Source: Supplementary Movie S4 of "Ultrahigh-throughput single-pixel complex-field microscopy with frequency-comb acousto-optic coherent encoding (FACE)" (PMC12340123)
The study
The authors build a near-infrared (1030 nm) microscope that uses one photodetector instead of a camera. Each position in the field is lit at its own frequency, and a Fourier transform of the signal gives an amplitude and a phase image. They try it on a resolution target, microfluidic droplets, live microorganisms and mixing solutions.

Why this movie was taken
It is the biological test. Live Paramecium (species and strain not given), cultured 2-3 days at 20-25 °C, are in a drop of culture on a slide without a coverslip. No stain or fluorescent label is mentioned. The panels are unlabelled; from their colour scales, the left (0 to 1) is taken to be amplitude and the right (-3 to 3) phase, probably in radians. Colours are computed values; on the right, yellow marks both ends of the scale. Playback is slowed eight times; many file frames are repeats. The system is described as running at up to 1000 Hz, 80 × 81 pixels, 3.76 µm resolution and a field of about 300 µm; whether all these settings apply here is not stated. No clock or scale bar.

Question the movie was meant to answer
What can be seen of live, unlabelled paramecia and any movement in the amplitude and phase images?

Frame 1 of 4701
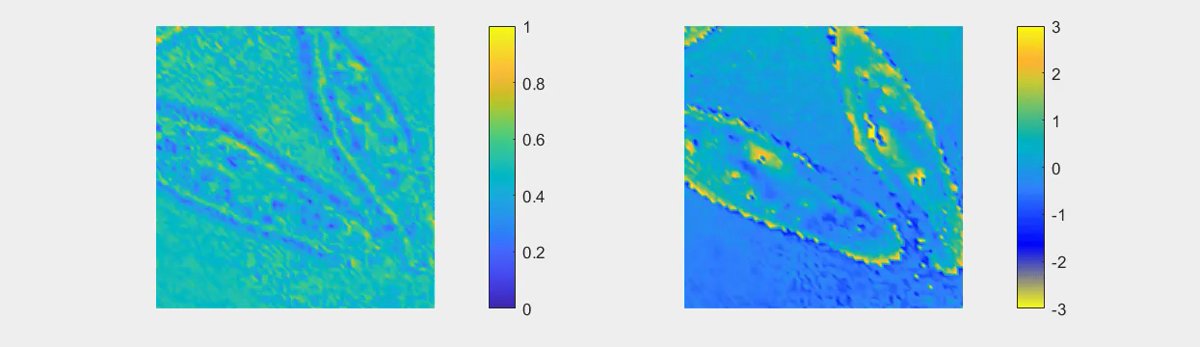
Each Paramecium is a single large, free-swimming cell held in shape by a stiff pellicle and covered in thousands of cilia. In paramecia generally, coordinated ciliary beating drives a helical swim and sweeps bacteria into the oral groove. Food vacuoles then circulate in the streaming cytoplasm, contractile vacuoles expel water, and membrane depolarisation lets in calcium, which reverses the beat and backs the cell away from obstacles. Without stain, contrast comes from how cell material scatters or absorbs light (amplitude) and delays it (phase), so the experiment asks which of these parts and movements show.

Two elongated, tapering cells lie with their ends close together, both cut off by the field, and a fragment of what may be a third enters at a corner. Their smooth, intact outlines suggest healthy pellicles. The cytoplasm is uneven: compact inclusions delay light differently from their surroundings, the strongest in the middle of the upper cell. These are probably food vacuoles, crystals or other dense granules; the macronucleus cannot be assigned. Phase jumps at cell edges and inside the largest inclusions are probably wrapping, so they do not give thickness directly. Cilia are too fine to resolve here, and one frame cannot tell whether the cells are swimming or resting, or which end leads.

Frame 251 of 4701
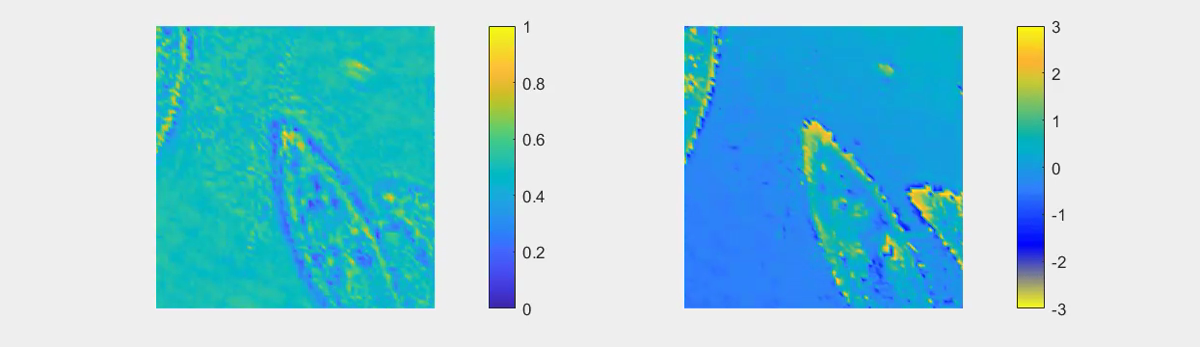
Both paramecia are alive and swimming, and they probably switch between forward and backward ciliary beating. At first they travel nearly side by side, lengthwise, until their tapered trailing ends enter the field. The cell on the right then backs up a little while its neighbour keeps advancing. Later the left cell backs up tail-first, its axis now steeper, while the right one advances again. Because the two move in opposite directions at the same moment, neither stage drift nor a uniform flow can explain the retreats. A small spot that never moves is probably a mark on the slide or optics, so it says little about flow.

If the tapered end is posterior, the retreats fit an avoiding reaction, in which calcium entry reverses the beat and the cell backs away. Contact could trigger this, but any obstacle is out of view, and mutual pushing could contribute. The left cell's dense inclusion mostly rides along with the body, so cytoplasmic streaming cannot be separated from swimming. The third cell leaves; another, or the same one returning, enters later.

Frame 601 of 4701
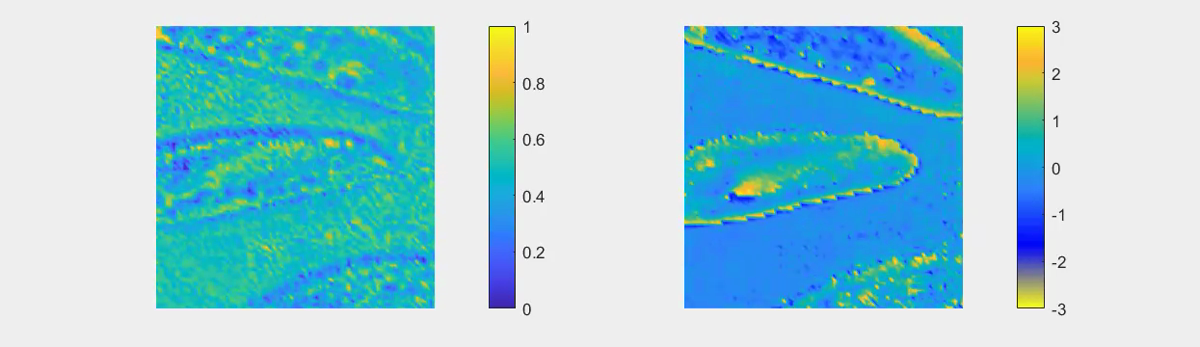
The paramecia are steering, and one probably performs most of an avoiding reaction. The cell that enters on the left first slides forward until almost out of view, then withdraws, bringing its rounded end back into the field. That end then swings through a wide angle, leaving the body nearly crosswise. In paramecia generally, calcium entry reverses the beat; as calcium is removed, different groups of cilia recover at different moments, which turns the cell before it swims on (PMC9946239). Here the swing fits that turn, although any obstacle is out of view and crowding could help rotate the cell.

The earlier tapered cell also pivots, its tip sweeping across in an arc before it moves out, leaving its flank in a corner. Another cell arrives blunt-end first, supporting the blunt end as anterior.

The turned cell's dense inclusion withdraws with the body and then swings with it, sitting close to the cut-off edge of the view for part of the turn. Its steady place in the body gives no sign of streaming or strong rolling.

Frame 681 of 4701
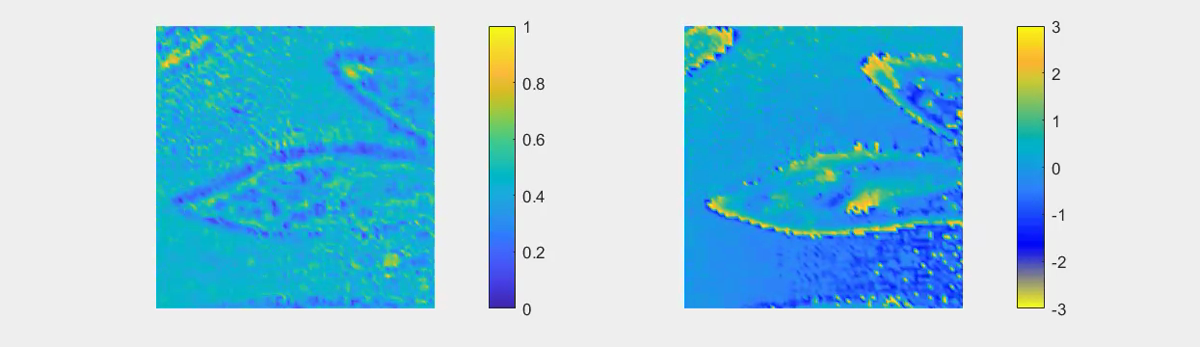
The turned cell now swims forward, completing the expected avoiding sequence of backing, turning and advancing on a new heading. Its blunt end leads out of view while its tapered tail enters behind, which suggests the cilia have returned to their normal power stroke as calcium is pumped out or sequestered. The neighbour above advances the same way, its tail also appearing. The two converge as the blunt end reaches the neighbour's flank, but neither backs up; they may pass at different depths or touch too gently to trigger reversal. The turned cell's axis levels slightly, from a curved swim path or a light push.

Its large inclusion stays roughly midway along the body and remains visible, so it is being carried, with no measurable streaming, though a partial roll could be hidden. The lower cell leaves, and another rounded cell margin enters at the opposite corner.

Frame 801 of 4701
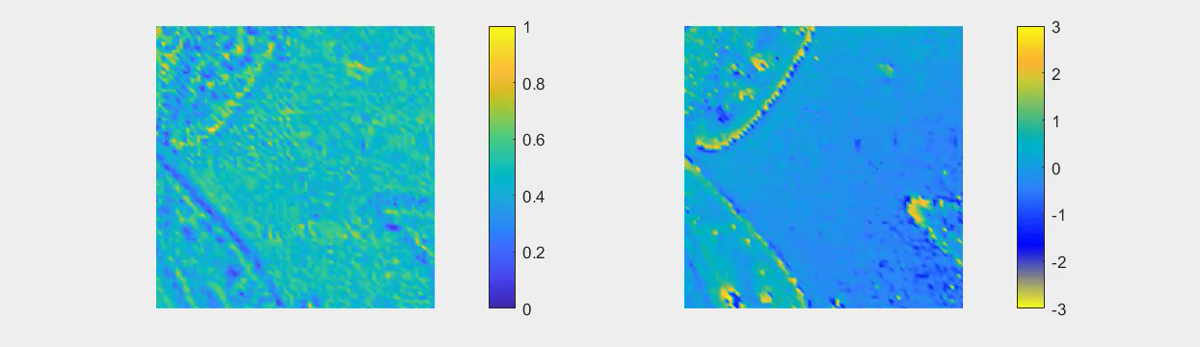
The turned paramecium keeps swimming forward on a curved path, so its cilia have held the normal beat since the avoiding reaction. Its tail crosses most of the field at a steady pace, without pausing or reversing, while its axis tilts away from the neighbour, whose tail also leaves. A helical swim seen from the side could curve this way, as could a light push.

Behind it, another cell sweeps in broadside, its flank swinging from nearly level to steep. Swimming along its own axis would not swing the flank this way, so it is probably pivoting, perhaps in the turning phase of an avoiding reaction, though its ends are out of view. It may be the lower cell returning, or that cell may never have fully left.

The rounded margin from before slips out, and a broad, inclusion-filled cell end arrives, closing on the pivoting flank. Its edge is bright in amplitude and the flank's dark, so the two may lie at different depths; no collision response shows.

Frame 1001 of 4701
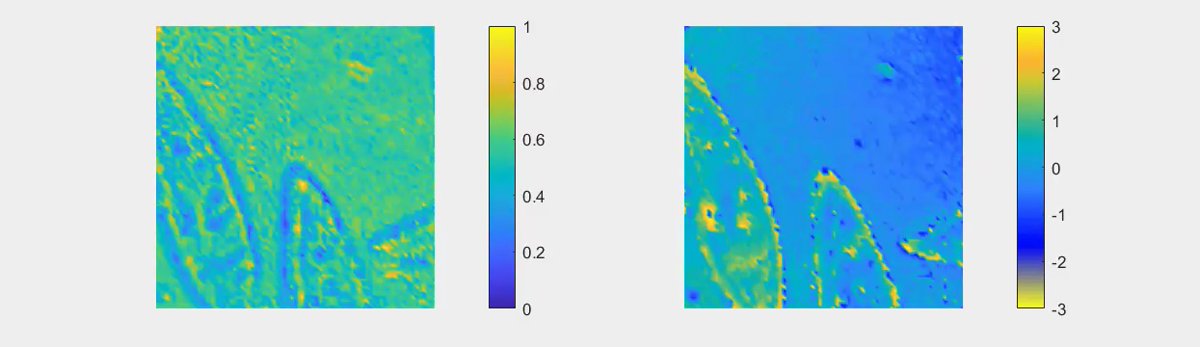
The paramecium with the broad, inclusion-filled end swims past its neighbour, then probably starts its own avoiding reaction. Its blunt end leads, swinging away from the pivoting flank until the two cells lie nearly parallel. It keeps advancing, so it either slides along the flank or follows a curved path. It nearly leaves before its tail withdraws back into the field, fitting calcium-driven ciliary reversal, although any obstacle is out of view.

Almost together, a tapered tip re-enters where the earlier turned cell left. If this is that cell's tail, both cells are reversing, perhaps after meeting each other or a shared obstacle.

The neighbour's flank keeps steepening, but slowly, and its inclusion moves with the body. The crossing cell's margin changes from bright to dark in amplitude, so a change in depth or tilt is likely and edge brightness is weak evidence of fixed separate depths. Its large inclusions also travel with it; streaming remains unresolved.

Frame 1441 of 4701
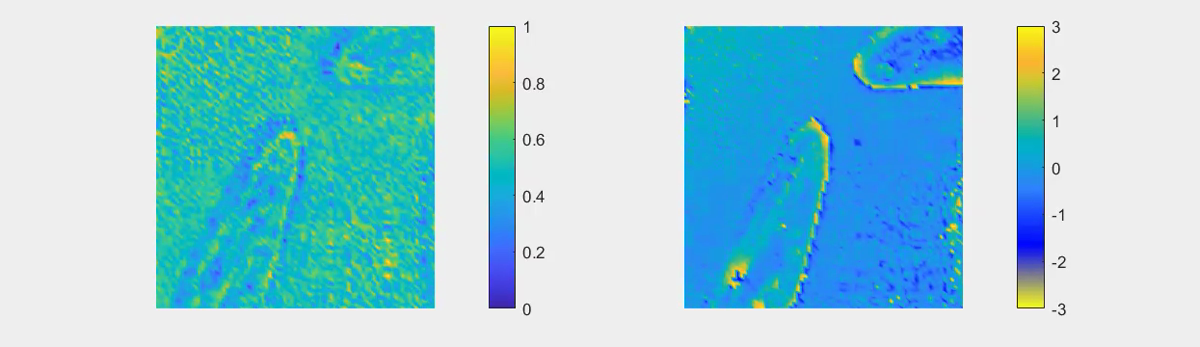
The long-pivoting paramecium now slides lengthwise, bringing its upper end into the field, then swings that end through upright until the body leans the other way. Its opposite end narrows toward a point just before it leaves. If that is the posterior, the cell backed up tail-first and then swung its blunt end, a second avoiding reaction; but both ends taper, so forward swimming on a curve also fits. Its largest inclusion and two smaller ones keep their spacing and turn together through much of this, so the cytoplasm carries them almost rigidly and little rolling is likely. Any streaming is too slow to show.

The inclusion-filled cell completes an avoiding reaction in one unbroken run. It backs up across the field until nearly its whole body is in view, its axis tilts as the front swings away, and it then swims out on the new heading with its pointed tail trailing. This fits calcium-driven reversal, a turn and a restored forward beat. Meanwhile a third cell crosses above it, turns upward and leaves with its narrower end trailing. The rounded end that later enters from the same side could be that cell returning or a different one.

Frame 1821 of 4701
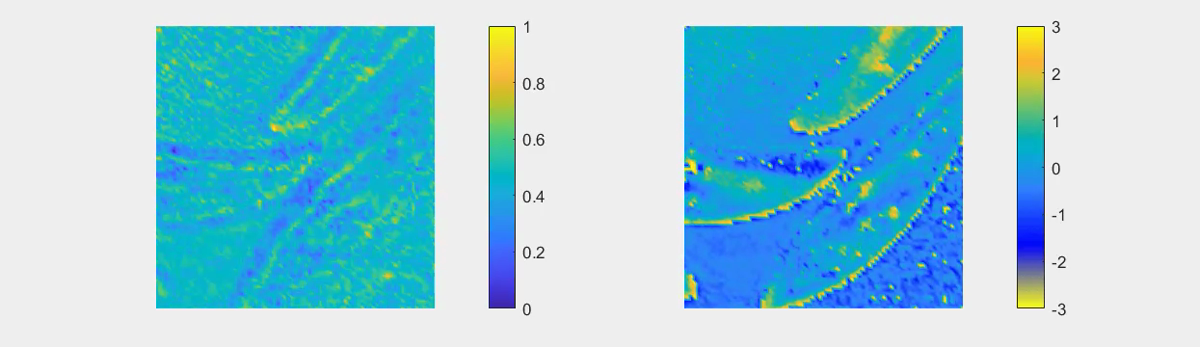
The long-followed paramecium probably makes a brief avoiding reaction, this time with possible triggers in view. It first advances until its tip nears the crosswise cell, while an inclusion-filled cell closes on its flank. As that cell sweeps blunt-end first across its tip, it backs up, pivots, then swims forward on a shallower heading until the tip leaves view. In paramecia generally, touching the front opens mechanosensitive channels, and the depolarisation lets in calcium that reverses the beat. Here contact is only a guess, since the cells may overlap at different depths, and the inclusion-filled cell swims on without reversing.

The large inclusion stays nearly the same distance from the tip through retreat and early advance, so reversing the cilia moves the whole body without visibly shifting its contents. It is less distinct at the end, perhaps from rolling.

A rounded-ended neighbour also draws back slightly, then advances steadily beneath or over the departing body, while another cell enters with a narrow end leading, possibly backing tail-first. A small free speck drifts briefly past the retreating cell, so the fluid near it is probably moving, or the speck swims.

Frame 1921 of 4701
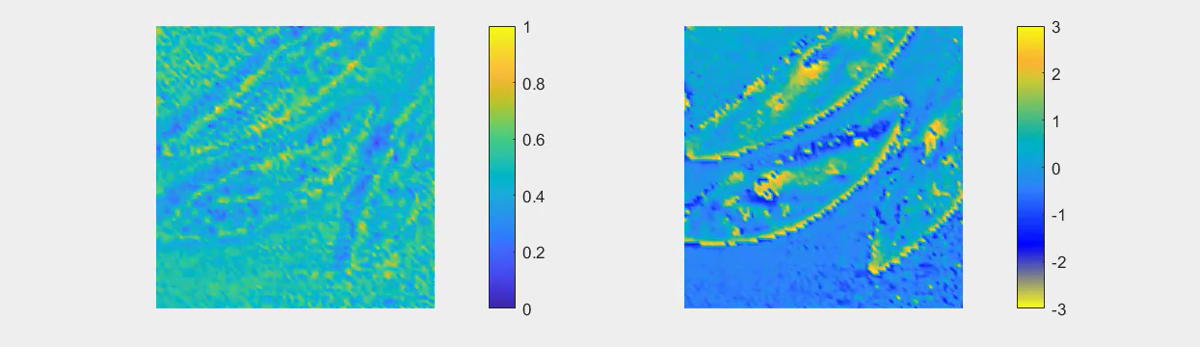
All three paramecia are now swimming smoothly, and the one probably making the avoiding reaction appears to have completed it. Its tapered tail enters view and trails the body away at a steady pace, fitting a restored forward ciliary beat. The tail shifts sideways as well as lengthwise and the body steepens, so the cell is following a curved path rather than a straight one.

The rounded-ended neighbour advances more slowly into the space being vacated, its axis tilting upward. A large inclusion comes into view behind its front and keeps roughly the same distance from it, so swimming carries it along and streaming remains unresolved.

The third cell glides past the neighbour in the opposite direction, narrow end first, its heading levelling. Its long, unbroken run weakens my suggestion of a brief tail-first retreat; it may be swimming forward with a slender front, or in prolonged reversal. Neither cell backs up as they pass, so any contact is too gentle to trigger reversal, or there is none.

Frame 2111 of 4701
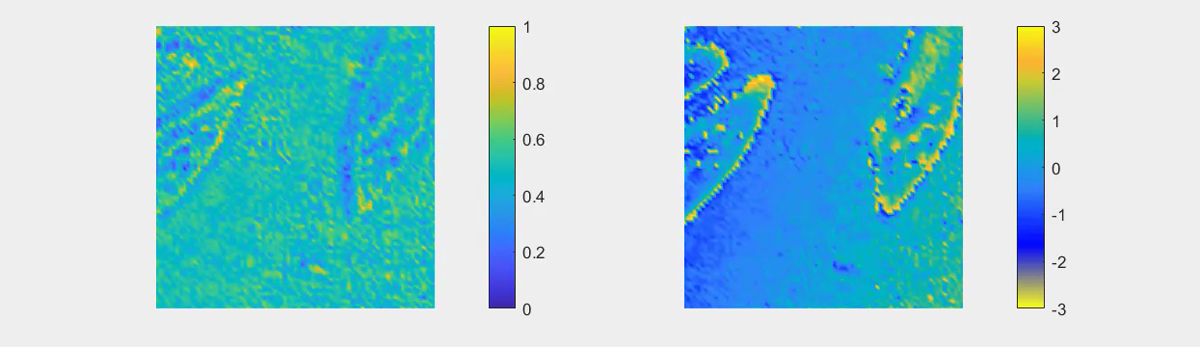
The paramecia keep their forward ciliary beat and disperse, with no visible reversal. The neighbour advances into the vacated space and brings almost its whole body into view; it is widest behind its middle, which fits a slender front leading. Its tail swings sideways as the axis steepens, so it follows a curved path. A helical swim could produce this, without an avoiding turn. Its large inclusion keeps nearly the same distance from the tail, again carried without detectable streaming. The strip of altered phase along one flank fades and a band ahead of the inclusion becomes clearer, possibly from partial rolling; the band cannot be assigned to the macronucleus.

The oppositely directed cell's trailing end proves pointed, favouring forward swimming with a slender front over prolonged reversal. Another cell's rounded end creeps in beside it. The first departing tail leaves completely.

A small speck enters near the neighbour's tail and drifts away. Unlike the earlier stationary particle, it may be carried by ciliary flow or be a small swimmer.

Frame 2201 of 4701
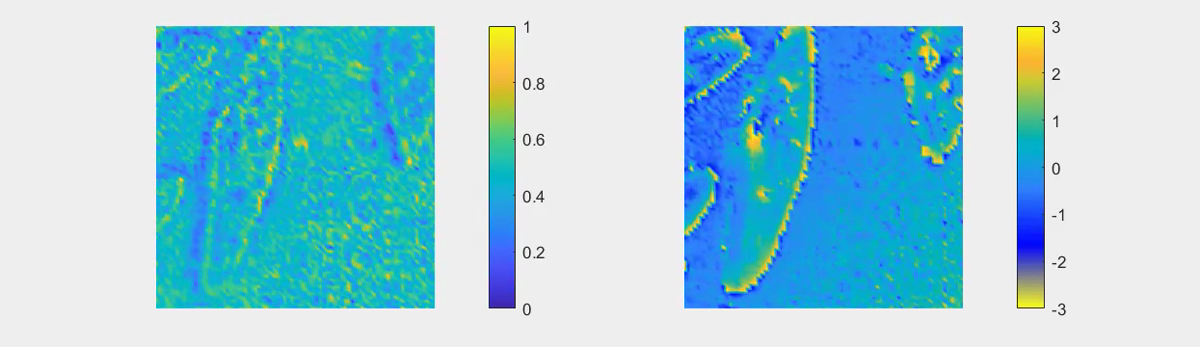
The departing paramecium has probably begun another avoiding reaction. After hanging almost still, it moves back pointed tail first, fitting calcium-driven ciliary reversal. Its tail leaves view as its slender, rounded opposite end enters and swings across, steepening the body to nearly upright. The upper flank then barely shifts while that rounded end keeps sweeping, as in a turn. In the last step, inclusions and rounded end move slightly the other way, perhaps the forward beat returning. Any trigger is out of view.

The large inclusion and a smaller one keep nearly the same spacing while their line rotates, so the cell carries them together and shows no measurable streaming.

The other cell keeps swimming out steadily, its tail trailing, so the reversal is not a shared response. Another cell's end appears beside the turning flank only late, so it is unlikely to have started the retreat. The speck drifts steadily until it lies just beside the turning cell's rounded end, at the edge of view; it may ride a ciliary current or swim, and no uptake is seen.

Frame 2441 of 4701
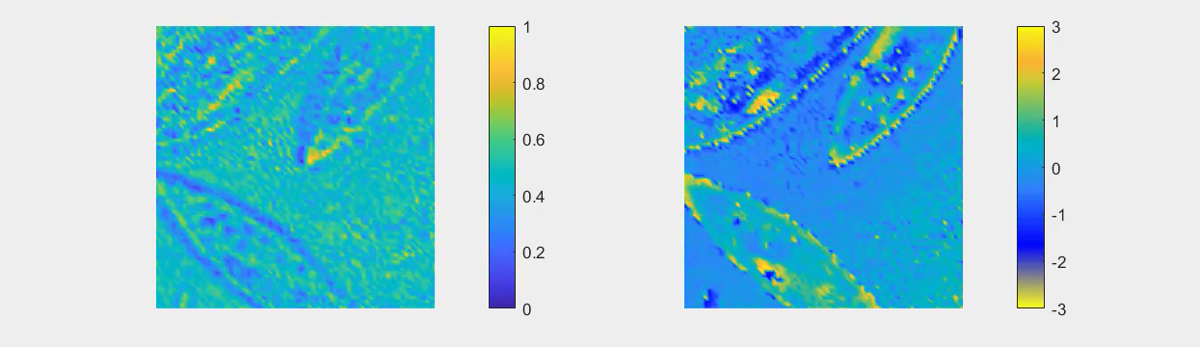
The turning paramecium completes its avoiding reaction by swimming forward, then probably begins another. Its slender front leads out of view and the pointed tail follows, supporting my suggestion that the forward beat was returning. Later the tail withdraws back into the field, shifts sideways, and the body swings from nearly upright to strongly oblique. This fits renewed calcium-driven ciliary reversal followed by a turn, although the front and any obstacle are out of view. During the forward run its large inclusion stays almost the same distance from the tail, so streaming remains undetectable. The speck passes to the far side of the cell and is not taken up.

A neighbour's rounded end meets or overlaps the passing flank, stays against it while the flank slides by, then draws away. If that end is its front, touch may have triggered reversal, but being dragged by the passing body or its flow is also possible.

Above, an inclusion-rich cell advances narrow end first, then slows. The other tapered cell, which had been leaving with this tip trailing, slows to a stop and then comes back tip first as its axis tilts. This fits tail-first backing by a fresh ciliary reversal, its trigger again out of view.

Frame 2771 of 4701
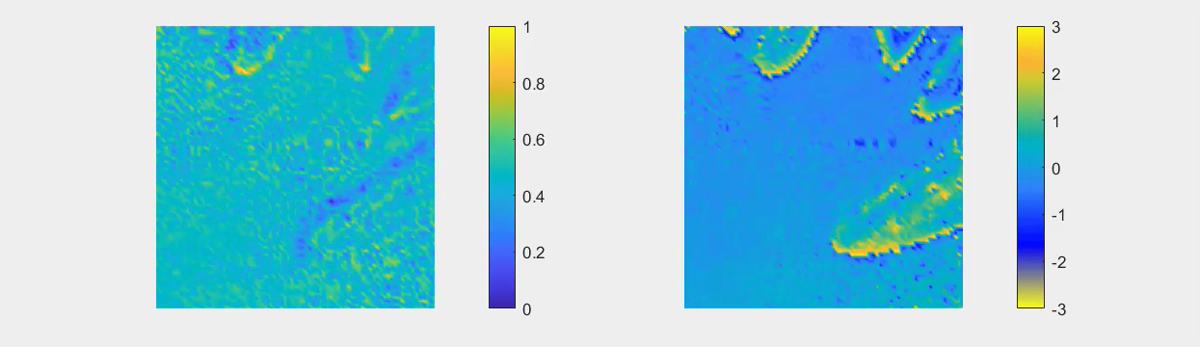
The turning paramecium probably completes its second avoiding reaction and swims off with a restored forward beat. It levels, then leaves lengthwise, pointed tail trailing. Another end soon enters from the same side and advances steadily; this could be that cell backing up again or a different cell swimming in.

The inclusion-rich cell now swims forward without reversing and its pointed tail follows, again fitting a slender front. As it draws alongside its tapered neighbour, that neighbour's tip first moves farther into the field, then follows it out. The neighbour's tail therefore backs a little more before it swims forward again. This further brief retreat fits a weak ciliary reversal, perhaps from contact, but a push from the passing cell or its flow could do the same.

The passing cell's large and small inclusions keep nearly the same distances from its tail as its axis steepens, so streaming stays undetectable. Beyond it, a tapered end appears briefly and a rounded end then edges in, too incomplete to tell whether they belong to one cell.

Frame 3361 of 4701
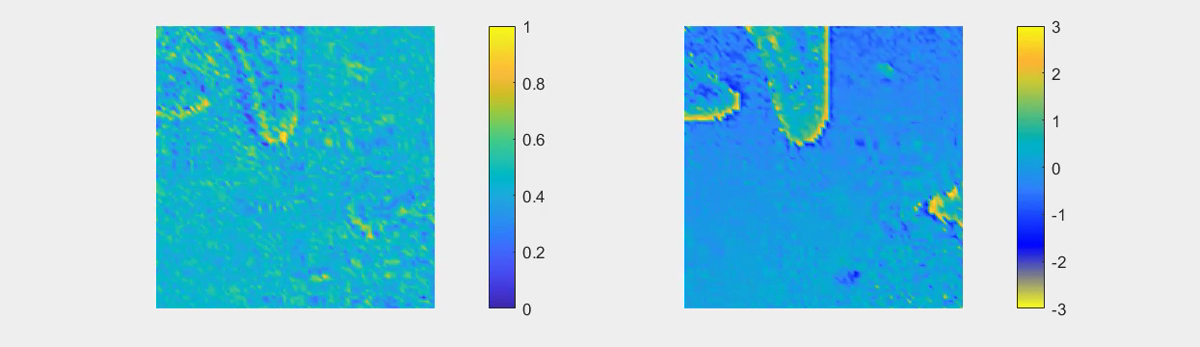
The oblique paramecium abruptly reverses course, probably starting an avoiding reaction. It first advances steadily with its narrower, rounded end leading. Over about 60 file frames it then draws back the way it came, several times faster than it advanced, its inclusions going with it until it is out of view. This fits calcium-driven ciliary reversal; no trigger is seen. Until the retreat its large and small inclusions keep nearly the same spacing, so streaming remains undetectable.

About 80 file frames later a tapered tip enters from the same side, sweeps across as its axis levels, then withdraws. If this is the same cell, it kept backing, turned, and swam off forward with its tail trailing.

A rounded-ended neighbour advances, slows almost to a standstill and tilts slightly. In paramecia generally, contact with fibrous material or suitably coated glass can stop the touching cilia and quiet most others (PMC8208649), but that is a guess here. Late on, a free speck crosses more than half the field while the slowed cell barely creeps; if flow carries it, something holds the cell, but the speck may swim or lie at another depth. Another blunt end comes alongside the slowed cell without visible contact.

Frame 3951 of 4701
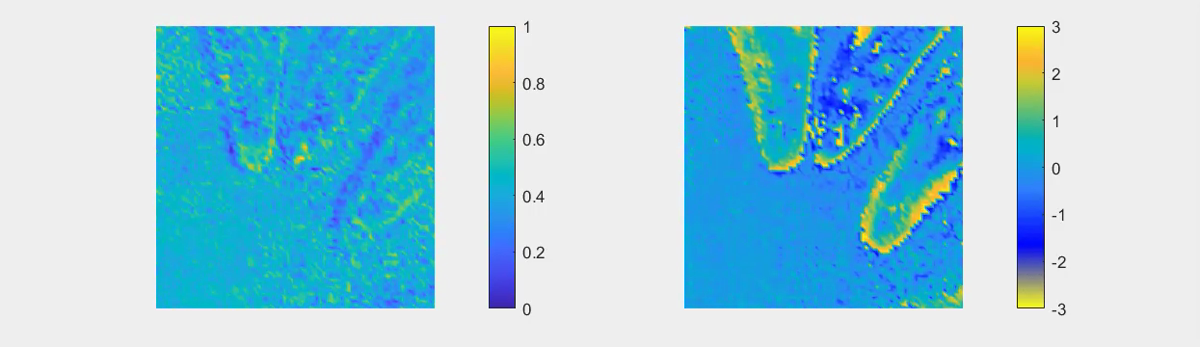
One paramecium probably makes two reversals in quick succession while another beside it barely moves. The reacting cell backs in pointed end first until that end nears the slowed cell's flank, then swings without a break from oblique through upright to the opposite lean, showing almost its whole body: pointed above, rounded below and rich in inclusions. Its rounded end advances briefly to the edge of view, the cell draws back pointed end first again, and finally the rounded end edges forward. This order fits calcium-driven ciliary reversal, a turn, a short forward run and a second reversal, with the pointed end as tail.

On the far side, the blunt-ended cell swims past the slowed cell and out at its front; its body then steepens and draws back the way it came, inclusions included. That also fits reversal with a turn, any obstacle being out of view.

The rounded-ended neighbour only creeps forward and tilts a little, even as an inclusion-filled cell slides along its flank to lie almost against its tip. This prolonged slowness strengthens the idea of quieted cilia, perhaps from surface contact, though the surface is not seen. Neither cell retreats, so crowding alone does not trigger reversal. Its visible end is smoother in phase than its neighbours, probably holding fewer dense vacuoles or granules there.

